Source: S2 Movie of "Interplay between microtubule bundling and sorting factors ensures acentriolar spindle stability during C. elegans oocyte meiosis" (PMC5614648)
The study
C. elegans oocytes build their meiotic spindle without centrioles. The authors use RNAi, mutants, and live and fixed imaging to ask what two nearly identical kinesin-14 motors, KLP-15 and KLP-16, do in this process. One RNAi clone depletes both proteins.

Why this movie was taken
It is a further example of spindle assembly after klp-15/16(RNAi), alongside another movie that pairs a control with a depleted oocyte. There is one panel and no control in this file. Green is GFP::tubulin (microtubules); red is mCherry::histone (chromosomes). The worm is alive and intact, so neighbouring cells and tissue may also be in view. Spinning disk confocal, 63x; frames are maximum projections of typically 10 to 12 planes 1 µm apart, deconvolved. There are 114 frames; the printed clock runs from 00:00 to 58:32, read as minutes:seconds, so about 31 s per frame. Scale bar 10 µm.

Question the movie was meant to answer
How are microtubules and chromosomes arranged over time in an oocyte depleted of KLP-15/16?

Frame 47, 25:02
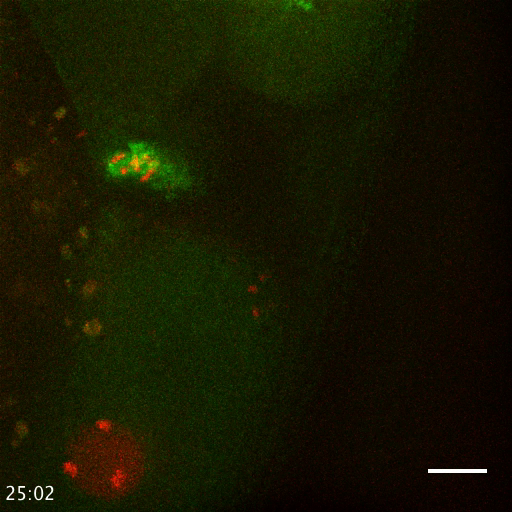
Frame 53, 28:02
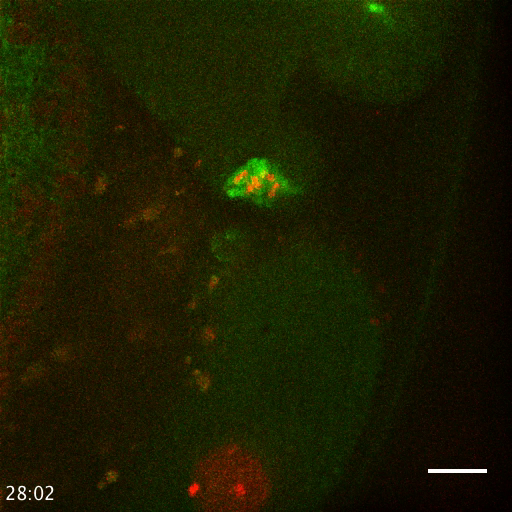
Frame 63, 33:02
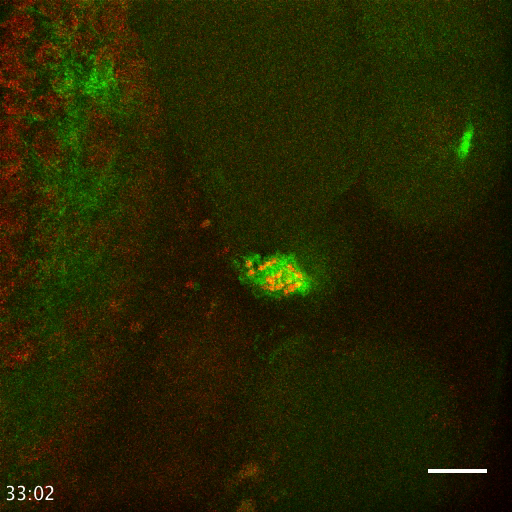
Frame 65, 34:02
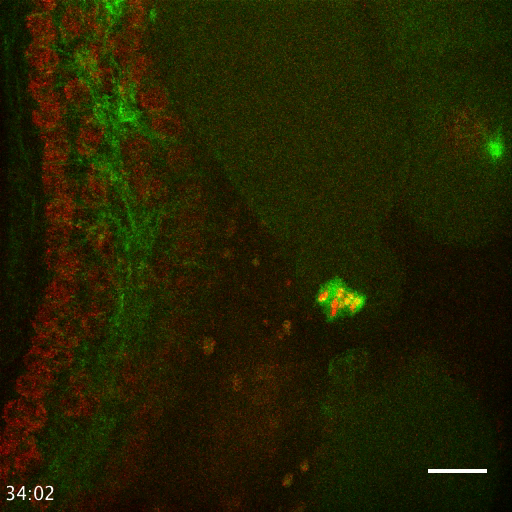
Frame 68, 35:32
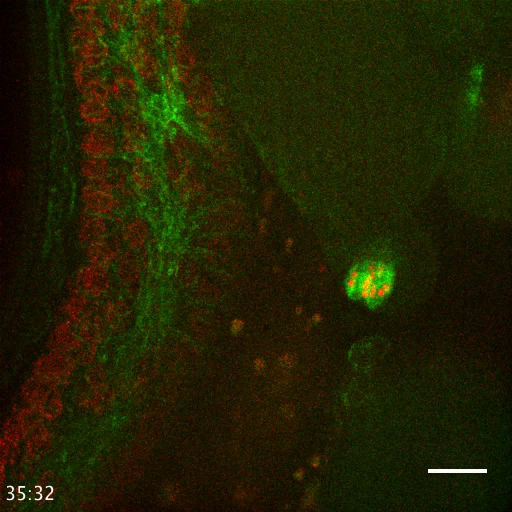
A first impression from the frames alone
The unsorted array contracts almost continuously for nearly 30 min, like a contractile microtubule network. Seen: the array's long dimension falls from about 15 µm (18:02) to 13 (21:02), 10-11 (24:32), about 10 (27:32), 8-9 (34:02), 7 (42:02) and 6-7 µm (46:32). The bivalents are drawn in with it and GFP::tubulin becomes denser. My notes split this into early compaction, a stable phase and late shrinkage, but the sizes could also form one decelerating contraction. Known: motor-driven microtubule networks contract in other systems, for example in Xenopus extract, where dynein gathers minus ends. Inference: without KLP-15/16 sorting, inward forces from dynein or other motors may act on a disordered network without an opposing outward force, so it shrinks as a gel. Late anaphase-type shortening could instead be a separate step.

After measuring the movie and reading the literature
Disordered spindle rounds up, then loses microtubules
In a worm egg lacking two motor proteins, the disorganised microtubule cluster first rounds up and later shrinks while losing microtubule signal, which fits the ordinary shrinkage before chromosome separation better than one long motor-driven contraction.

A C. elegans oocyte depleted of KLP-15/16 builds a disordered microtubule array instead of a bipolar spindle. The first reader saw it shorten for nearly 30 minutes and suggested one continuous contraction of a motor-driven network. No motor was perturbed, no anaphase marker is present and only 2D projections exist, so mechanism is untested here.

The shortening is real: the long axis falls from 14.4 µm at 18-20 min to 6.3 µm at 46-48 min. But the short axis stays at 6-7 µm until about 40 min and only then falls; this break holds at 5 of 6 brightness cutoffs, with the refocus step allowed for. The early loss of length is therefore largely rounding: aspect ratio falls from 2.3 to 1.4, and bivalents move closer mostly before 23 min. Area is less clear. Piecewise models win at 3 of 6 cutoffs, one is a near tie, and a straight line wins at the two lowest; peak-relative area drifts steadily down. An exponential is never the best area model, though it fits the long axis alone as well as segments do.

Tubulin signal speaks against contraction in the late step. A contracting gel should keep its polymer and become denser. Here summed GFP falls by about 40% between 38-40 and 46-48 min while mean density also falls. Earlier densification is compromised by a stage and focus change near 33 min, when histone signal jumps too.

Late shrinkage with tubulin loss occurs in 3 of 3 depleted oocytes measured: this one, S1 and S6. In S1, fixed-cutoff area is flat until about 22.8 min and then drops, although its peak-relative area shows no plateau. One S6 control also shortens before segregation.

The source paper already describes the collapse into a ball, citing this movie, draws it in Fig 8, and plots smaller early-anaphase volumes, concluding that the array shrinks in preparation for anaphase as in wild type. Shrinking apolar spindles are also known in cohesin mutants, attributed there to APC-dependent CDK1 inactivation. Extract networks driven by dynein instead relax to a constant final density.

Inferred only: that the late step is anaphase-linked. Chromosomes do not clearly separate, which Fig 5B shows is common in this depletion, and shrinkage is slower than in S1 and S6. Whether early rounding reflects inward force or release from the narrow cell tip remains open. What is left as new is a rough time course, not a contractile state.

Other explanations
A) One decelerating motor-driven gel contraction (0.07). For: major axis alone fits an exponential (tau about 9 min); S1 peak-relative area decelerates. Against: exponential is never the best area model at 6 cutoffs; short axis is flat then falls; late tubulin is lost without densification; S1 densifies at constant fixed-cutoff area. Foster et al. predict relaxation to constant final density with stabilised microtubules.
A2) One steady, roughly linear shrinkage by loss of polymer (0.15). For: a line is best for area at +30 and +40. Against: short axis; tubulin in S1 rises before it falls.
B) Early phase only is inward motor contraction (0.2 for that phase). For: bivalent spread 2.8 to 2.1 µm; long axis also shortens in S1 (12.0 to 8.8 µm, 17-21 min). Against: bivalent spread in S1 hardly changes (about 2.1 to 2.0). Dynein untested.
C) Early phase is release of cell-end squeezing (0.3 for that phase). For: the array lies across a pointed tip, and a rounded lobe is beside it by about 24 min. My crude cytoplasm-fraction measure (0.70 to 0.92, back to 0.70 by 28-32 min) does not settle it.
D) Tilt or focus explains everything (0.05). Focus does explain the 33 min step; tilt should not shrink both axes late.

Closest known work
Nearest: PMC5614648 (source; passages and figures opened): same collapse and same pre-anaphase shrinkage, in fixed volumes and a drawn model. Left as new: only a rough live time course in one to two oocytes.
PMC9632809 (passages opened): apolar 'amorphous clouds' in cohesin mutants shrink with wild-type timing, attributed there to APC-dependent CDK1 inactivation; different cause of apolarity.
PMC8225387 (passages opened): wild-type spindles shorten with microtubule density first rising then falling; resembles S1; differs in being bipolar.
PMC4764591 (passages opened): dynein-driven contraction of Taxol-stabilised extract networks, exponential, to a constant final density; the late phase here loses signal instead.
PMC8963883 (passages opened): dynein as an inward force opposing KLP-18 in oocyte spindles; supports inward force in principle only.
PMC7328010, PMC5684144: search results only, not opened.

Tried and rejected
Major axis alone: cannot tell rounding from contraction. Single cutoff: replaced by a six-cutoff sweep with a refocus step, which weakened the area plateau and supported the short-axis break. Mean GFP across the whole series: rejected because histone jumps too at 33 min. Post-33 min frames alone: near tie for area. Frames 62 and 100 dropped (movement-split array; failed segmentation); frame 63 also dropped from fits. No repeated frames in the main movie; the S1 control is frozen at 12:55, so it is no late control. S1 frames 5-7 min and frame 22 not used (tracking errors, saturation). Cytoplasm fraction around the array as a test of cell-tip squeezing: inconclusive.

